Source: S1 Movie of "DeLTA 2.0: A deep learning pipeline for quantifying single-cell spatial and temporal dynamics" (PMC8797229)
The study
The authors present software that uses two trained neural networks, one to outline bacteria (segmentation) and one to link them between frames (tracking), then reconstructs lineages and records pole age in two-dimensional time-lapse movies.

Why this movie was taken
It is part of the test set used to measure segmentation and tracking errors. The original images come from a published dataset (van Vliet et al.), apparently colony 150310-05 of the trpL data, and were not used for training. Single panel: phase contrast images of E. coli on an agarose pad, with the software's output drawn on top. Outline colours are computed labels, not fluorescence; each colour represents a unique cell and can be followed over time. White arrows mark division events called by the software. Small white and coloured dots mark each cell's new and old poles, respectively. No drug treatment is mentioned for this movie. 69 frames; the printed clock (HH:MM) runs from 00:00 to 05:40, about 5 min per frame. No scale bar.

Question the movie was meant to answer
How well does the software outline and follow individual cells, their divisions and their poles in a movie it was not trained on?

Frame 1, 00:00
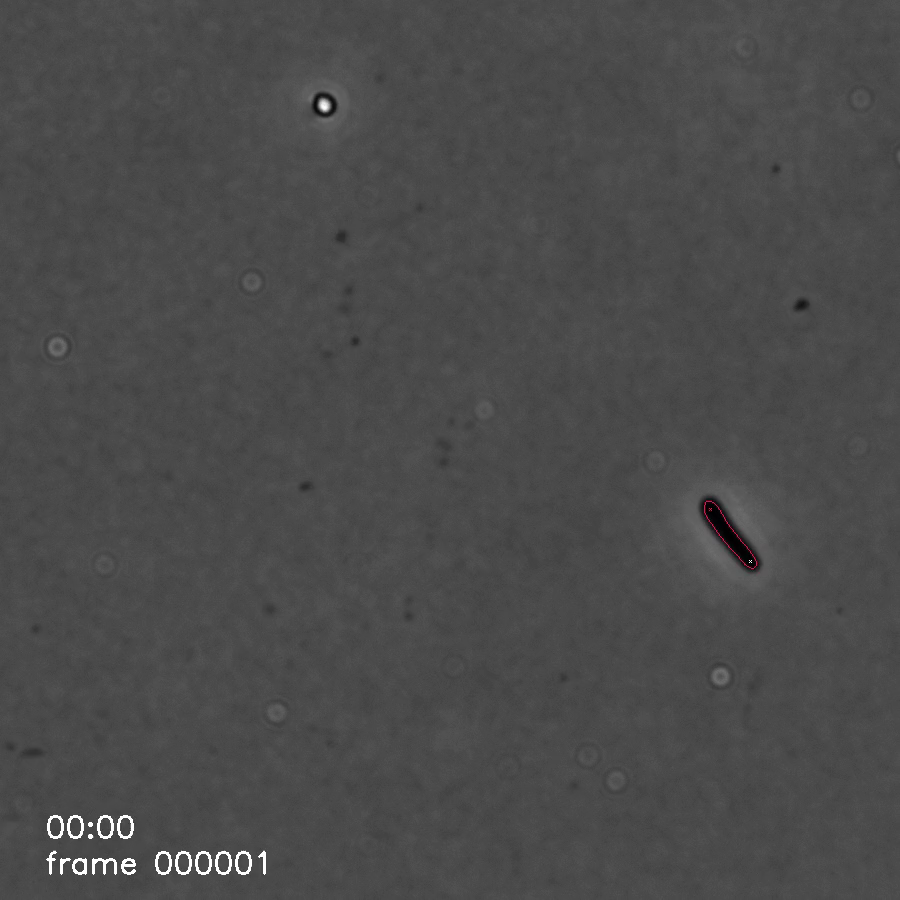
A single *E. coli* rod sits alone on the nutrient agarose pad, the apparent founder of the colony to come. It looks dark in phase contrast because its protein- and nucleic-acid-rich cytoplasm has a higher refractive index than the agarose. The other specks and rings carry no outline and do not look like rods, so they are probably debris, pad texture or marks in the optics.

From other work, *E. coli* grows by inserting new peptidoglycan along its side walls, guided by MreB, so it lengthens while its width stays nearly constant. Once the chromosome has been copied and segregated, an FtsZ ring at mid-cell directs septum building. Each daughter then inherits one old pole and one new pole made at the septum. Repeated divisions on a pad usually give a flat microcolony of pressed-together relatives, a demanding test for software that must keep every cell, lineage and pole distinct.

The founder is an intact, slightly bent rod about five times longer than wide, with no clear mid-cell constriction. It is probably between divisions, though one frame cannot show whether it is growing or still in lag. Its poles are already marked old and new, but that assignment must be arbitrary, since its birth was not filmed.

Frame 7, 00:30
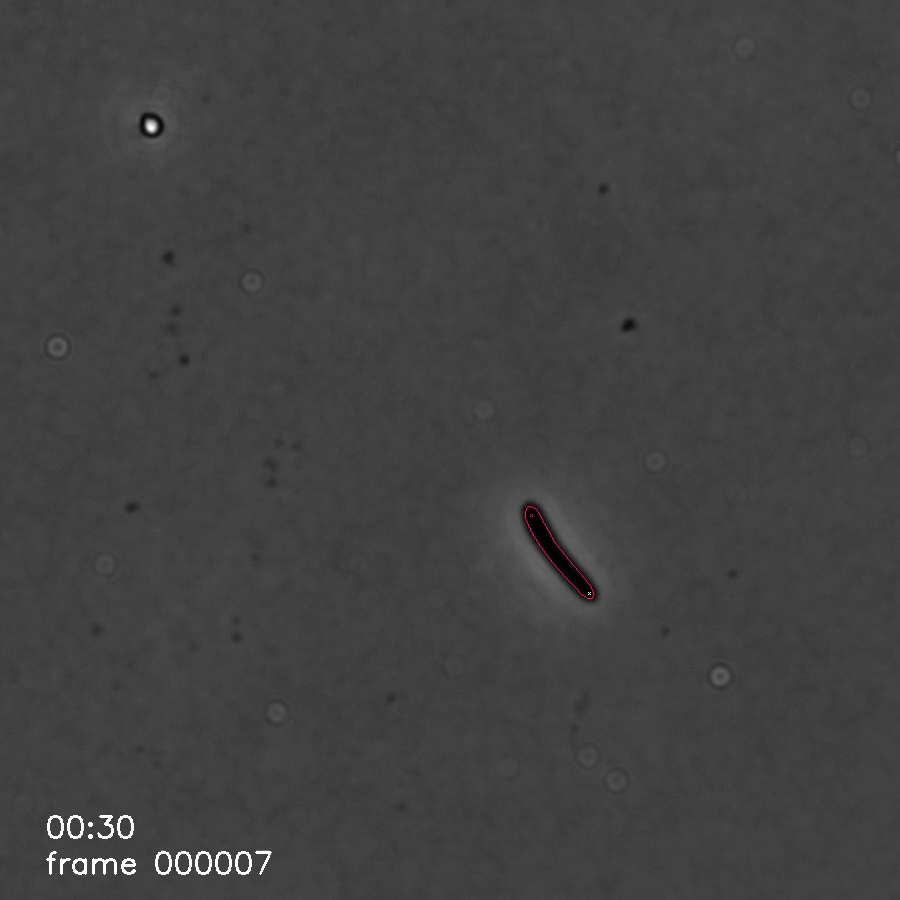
The founder is growing: over 30 minutes it lengthens by about a third at nearly constant width, so lag, left open earlier, is either over or was very short. This is what side-wall elongation predicts, with new peptidoglycan inserted along the cylinder while the poles stay largely inert. The gain is gradual from frame to frame, and if growth is exponential it implies a length doubling time of a bit over an hour. The gentle bend persists, perhaps because the wall itself is curved or because the cell adheres to the pad.

No clear mid-cell constriction has formed, and the cell keeps one outline and the same pole labels. Chromosome replication and segregation are probably under way, but phase contrast cannot show them.

The cell's large displacement is not swimming, because the dark specks move with it as the pad or stage drifts. The pale rings stay fixed, so they probably lie in the optics rather than the pad.

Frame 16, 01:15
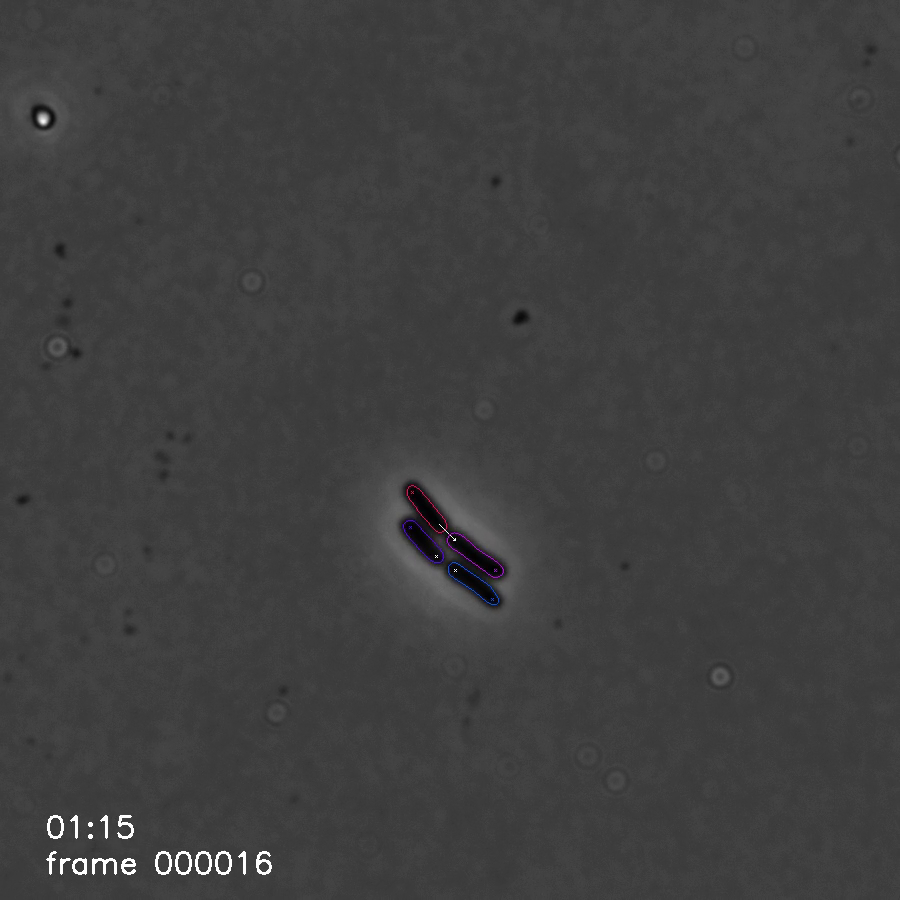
The founder has passed through two rounds of division, leaving four cells in two side-by-side pairs. It constricted at mid-cell by 00:45 and was called divided at 00:50. Its daughters first lay end to end, but by 01:00 they had slid past each other with their new poles at opposite ends, probably because elongation against pad friction buckled their weak junction. One daughter then divided by 01:10 and the other by 01:15.

Total cell length about doubles in roughly 40 minutes, faster than the earlier estimate of over an hour, so the founder was probably still recovering from lag. The daughters divided after only 20–25 minutes, and at shorter lengths than the founder had reached. The founder was therefore probably overlong, perhaps with extra chromosome copies, and its descendants are dividing down to normal size.

The poles made at the first septum are now old poles of known age, and the labels follow them correctly through the sliding.

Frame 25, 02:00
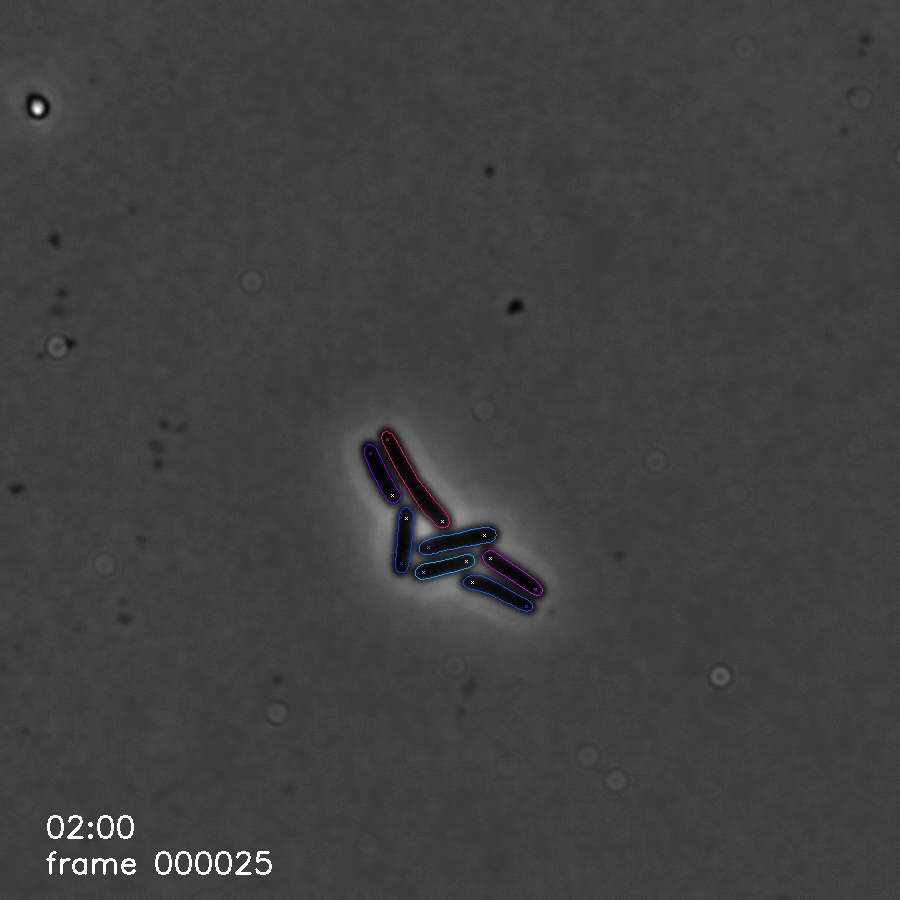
The third round of division is nearly complete: three of the four cells have split, making seven. The two cousins side by side at one end divided together by 01:45. A third cell was pinched at mid-cell at 01:50, still under one outline, and was two cells by 01:55. The fourth has about doubled in length without dividing, so its septation is probably imminent.

Total length still doubles in about 40 minutes, so growth is steady. Cycles have lengthened from 20–25 to 30–45 minutes or more, supporting the idea that the earlier rapid divisions reduced an overlong founder. The slower two were the shortest at birth, so they probably needed longer to reach division length, as size control predicts.

Growth is also folding the colony. The two original rows have bent into a chevron, and the daughters at its centre have swung out of line with their sisters, probably because elongation compresses weak end-to-end junctions. The new-pole marks still sit at the ends made by the latest septa.

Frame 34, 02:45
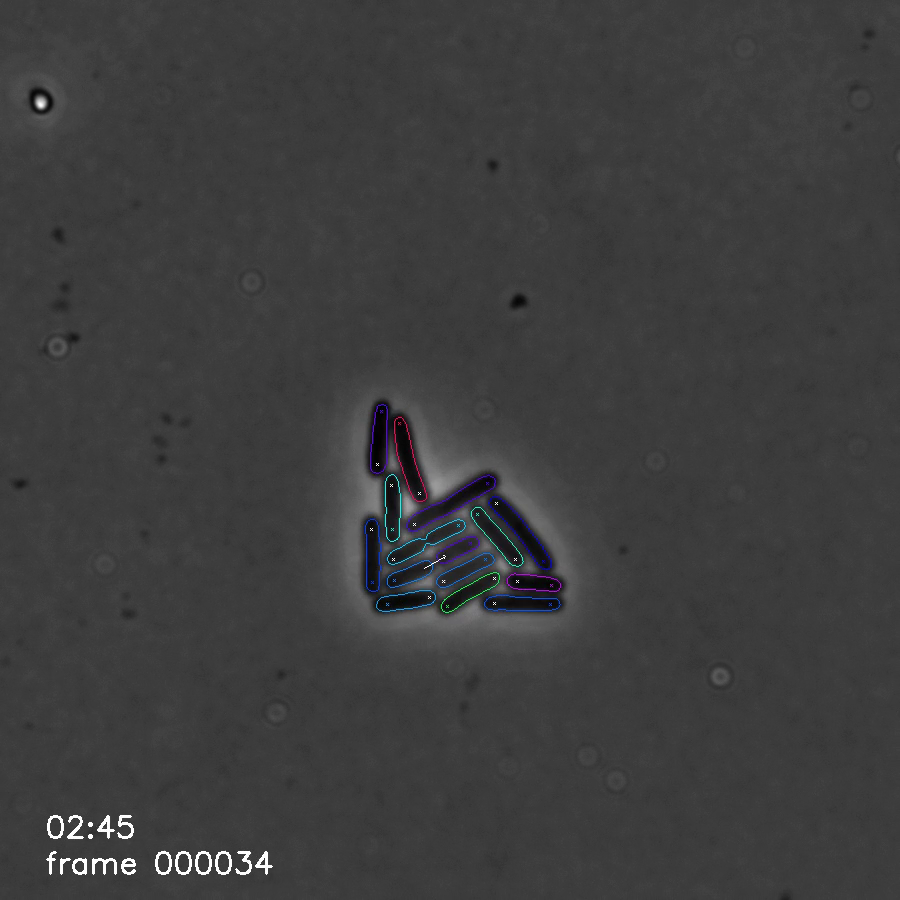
The colony has grown from 7 cells to 15, and its generations now overlap. The long cell flagged earlier divided by 02:05, completing the third round. Six of the resulting eight then divided between 02:15 and 02:35. At 02:45 one granddaughter, born only about 25 minutes earlier, splits, while a close neighbour is deeply pinched under one outline. The long cell's two daughters remain undivided after 40 minutes. Total length now doubles in about 45 minutes, so growth is fairly steady while division timing varies, probably through differences in birth size and septation timing.

Growth has also packed the chevron into a compact patch. The long cell's inner daughter swung from alignment with its sister to a steep angle, probably levered by elongating cells beneath it. Elsewhere, relatives slid alongside one another into short stacks with differing orientations, as buckling end-to-end junctions would allow. The pole marks I can follow remain consistent with the latest septa despite these rotations.

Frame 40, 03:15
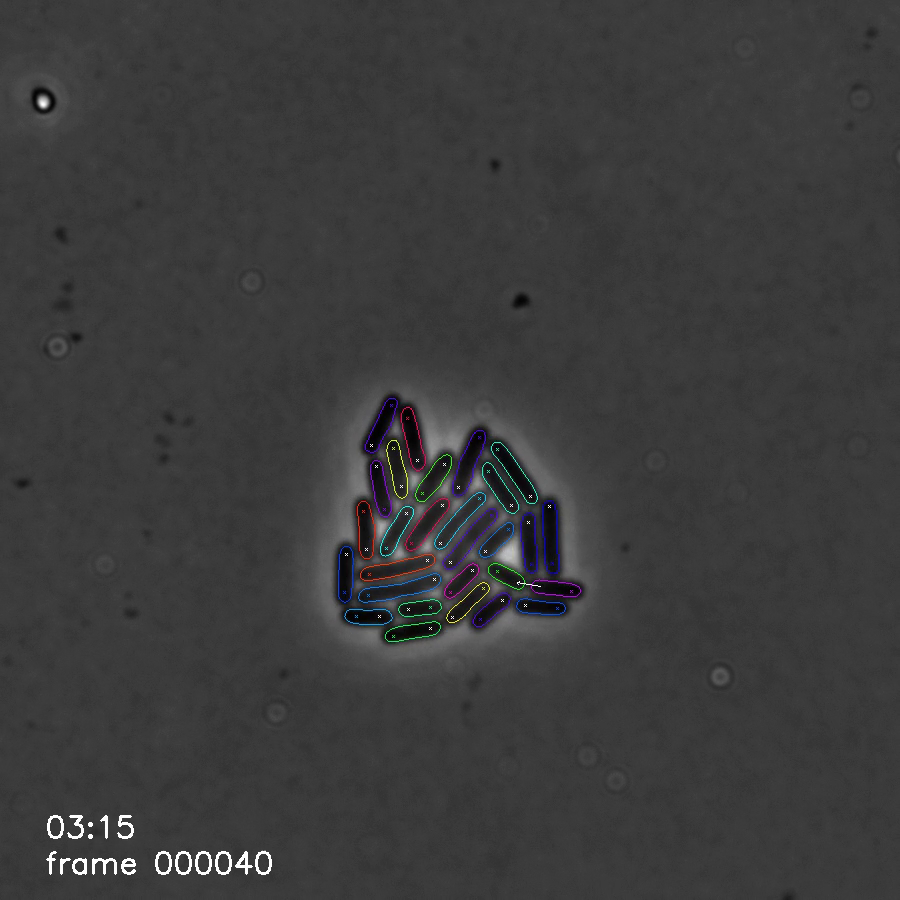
The colony is completing its fourth round of division, going from 15 to 28 cells. Every cell present at 02:45 has divided except the two sisters born then. Eight divisions cluster at 02:55–03:00, including both daughters of the former long cell, about 50 minutes after their birth. Total length grows roughly 1.55-fold, so doubling still takes about 45–47 minutes with no sign of nutrient limitation. The undivided sisters are now among the longest cells and probably near septation.

Several mothers, including the last two to divide, show a deep mid-cell pinch one frame before the split is called. The final, optically visible stage of septum closure therefore takes only about 5–10 minutes, although FtsZ assembly probably began earlier.

Elongation keeps buckling fresh junctions. Along one flank, two neighbouring mothers divide and their paired daughters bend into an angle, opening a small cell-free gap inside the colony. On the opposite side, newborns swing into the notch, making the patch more compact.

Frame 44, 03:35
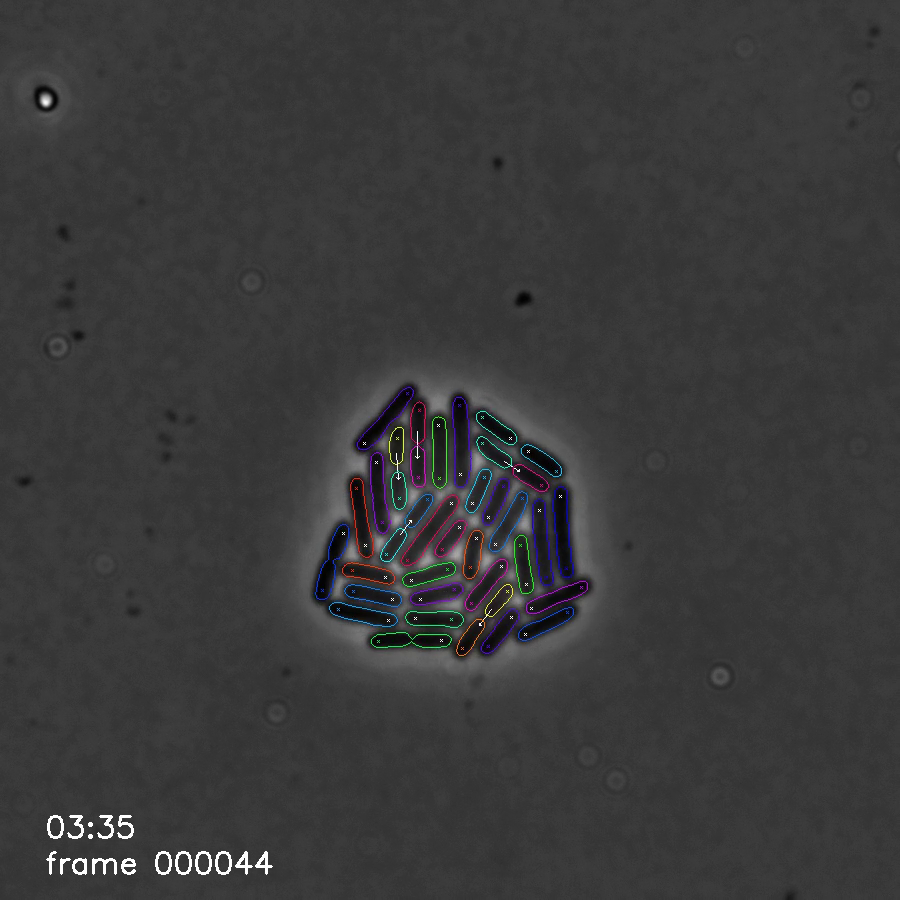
The colony enters its next wave of division, going from 28 to 38 cells as septation spreads unevenly. One mother divides by 03:20, two more by 03:25, two by 03:30 and five by 03:35. The early ones were among the longest cells and include the two sisters flagged earlier, one dividing by 03:20 and the other by 03:25. Total length grows about 1.35-fold, so doubling takes about 46 minutes, and both edge and interior cells keep lengthening.

Several mothers again pinch deeply one frame before their split is called, while others show no clear pinch first, so final closure can probably finish within about 5 minutes. Two edge cells are now deeply pinched but keep single outlines.

Growth also closes openings. By 03:20 the inner daughter of the last pair has swung almost perpendicular to its sister into the gap described earlier. Another cell turns parallel to its neighbour and helps fill the notch. Neighbours' elongation probably levers such cells into free space, making the patch rounder.

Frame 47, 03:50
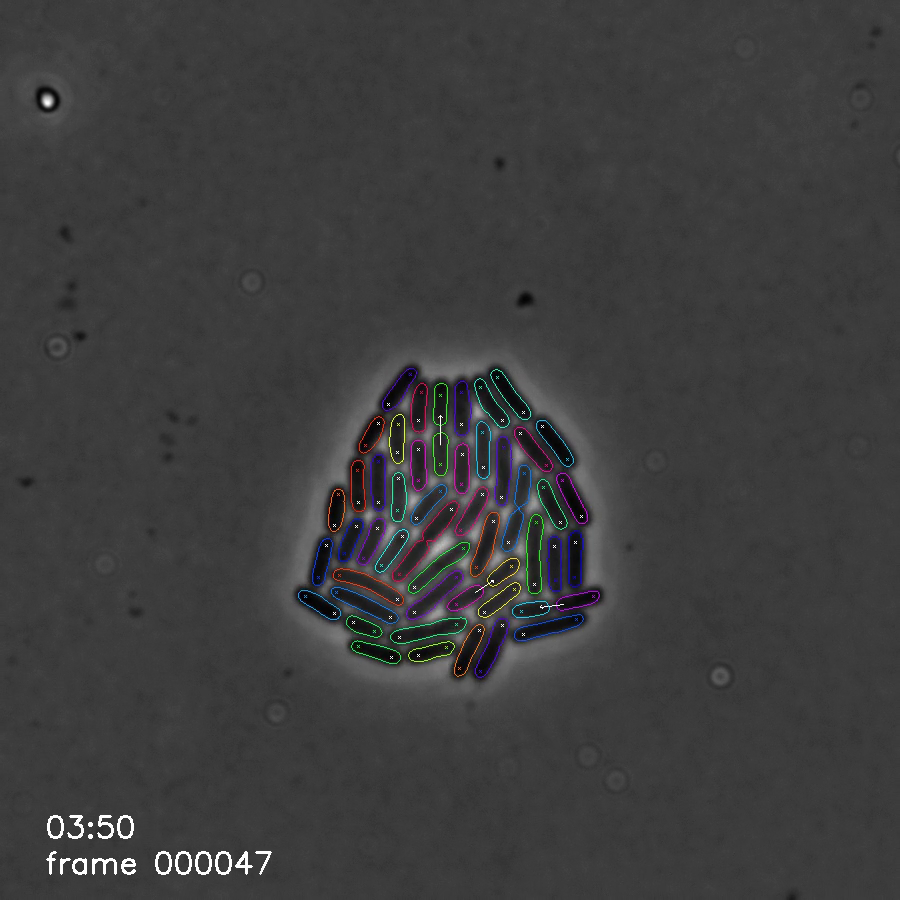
The colony passes the peak of this division wave, rising from 38 to 50 cells. Both edge cells flagged as deeply pinched split by 03:40, seven more mothers divide by 03:45, and three by 03:50. The burst at 03:45 includes two adjacent pairs of neighbours, one on each flank. They are probably close relatives born at similar times, still partly in step. The patch's footprint grows about 1.25-fold in 15 minutes, consistent with the earlier 46-minute doubling and no visible nutrient limitation.

Septation is also advancing inside the patch. One interior mother has just split, and another is sharply pinched. A third, near the centre, has halves offset at mid-cell under one outline, so it may already be two cells.

Confinement seems to shape how daughters settle. On the right flank, two neighbouring daughters tilt together away from their sisters, folding at the fresh junctions. Near one end, neighbouring sister pairs instead stay in straight parallel files, probably because each side supports the other, and their elongation helps extend the colony along that axis.

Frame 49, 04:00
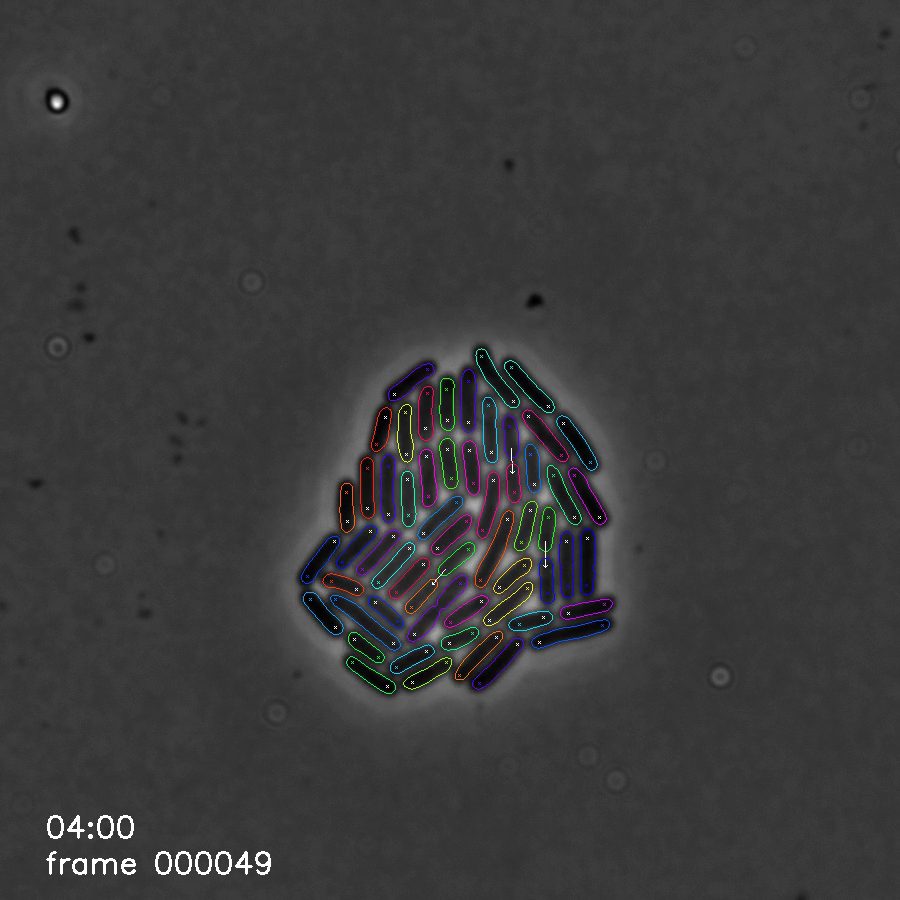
The division wave now runs mainly inside the patch, taking the colony from 50 to 57 cells. Four mothers split by 03:55 and three by 04:00, all at least one cell in from the rim, so interior bacteria are still dividing, with no sign that crowding or nutrient loss has stopped them. The sharply pinched cell and the offset-halved central cell flagged earlier were both called divided at 03:55, supporting the suspicion that the latter's septation was nearly complete. Another mother pinches deeply at 03:55 and splits by 04:00, while a lower central cell is now pinched under one outline.

The footprint grows roughly 1.17-fold in 10 minutes, so growth continues at the earlier rate. Elongation also realigns neighbours: at the base, the daughters of a nearly horizontal mother both tilt and stagger, coming closer to parallel with the interior cells. On the left flank, an edge cell swings outward, opening a notch beside its neighbour, probably because lengthening cells behind it push toward the unconfined rim.

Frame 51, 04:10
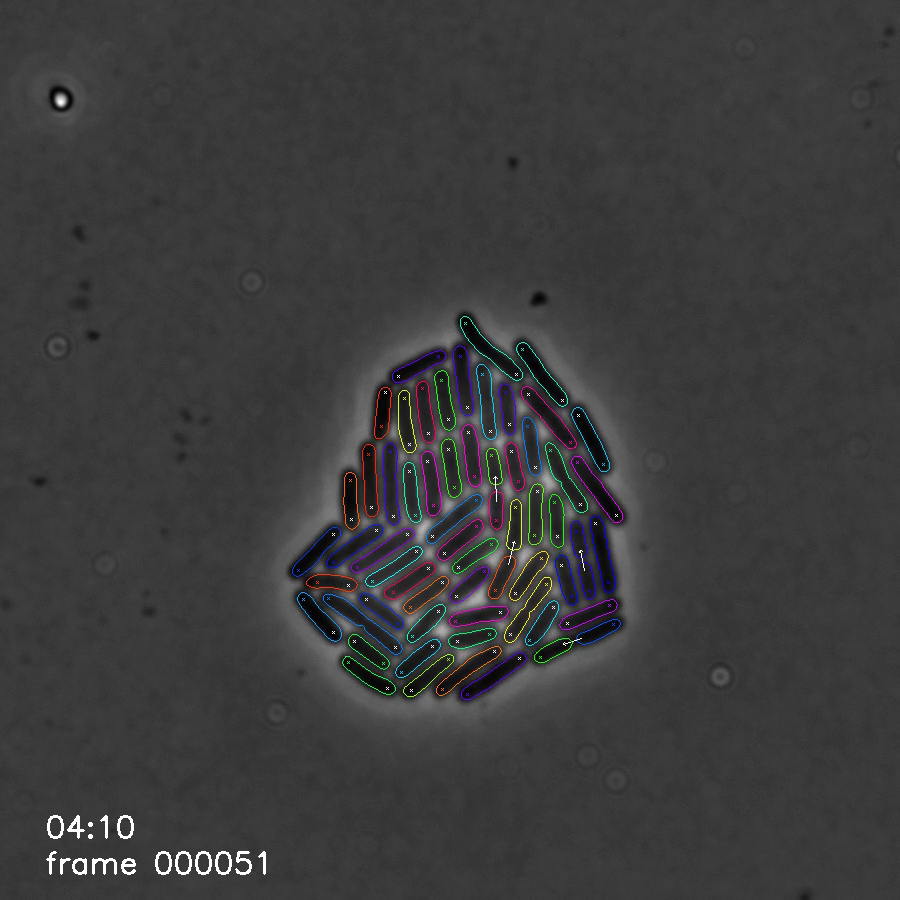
The division wave briefly slows while growth continues: the colony goes from 57 to 58 cells by 04:05, when the pinched lower-central cell flagged earlier is called divided, then to 62 at 04:10. Of the four latest splits, two are in long central cells, one is a cell in from the right flank and one is at the basal edge, so division is no longer mainly internal. Three more cells (right flank, lower right and lower left) are clearly pinched under single outlines and probably near separation.

The footprint again grows about 1.15-fold in 10 minutes, close to the earlier rate, whereas cell number rises only 1.09-fold. The lull therefore probably reflects lingering synchrony among relatives, not slower biosynthesis.

Elongation also deforms the patch. A cell just inside the lower-right rim swings from nearly horizontal to steep, aligning with its pinched neighbour, while a curved cell at the apex slides outward past the rim, probably pushed by lengthening cells beneath it.

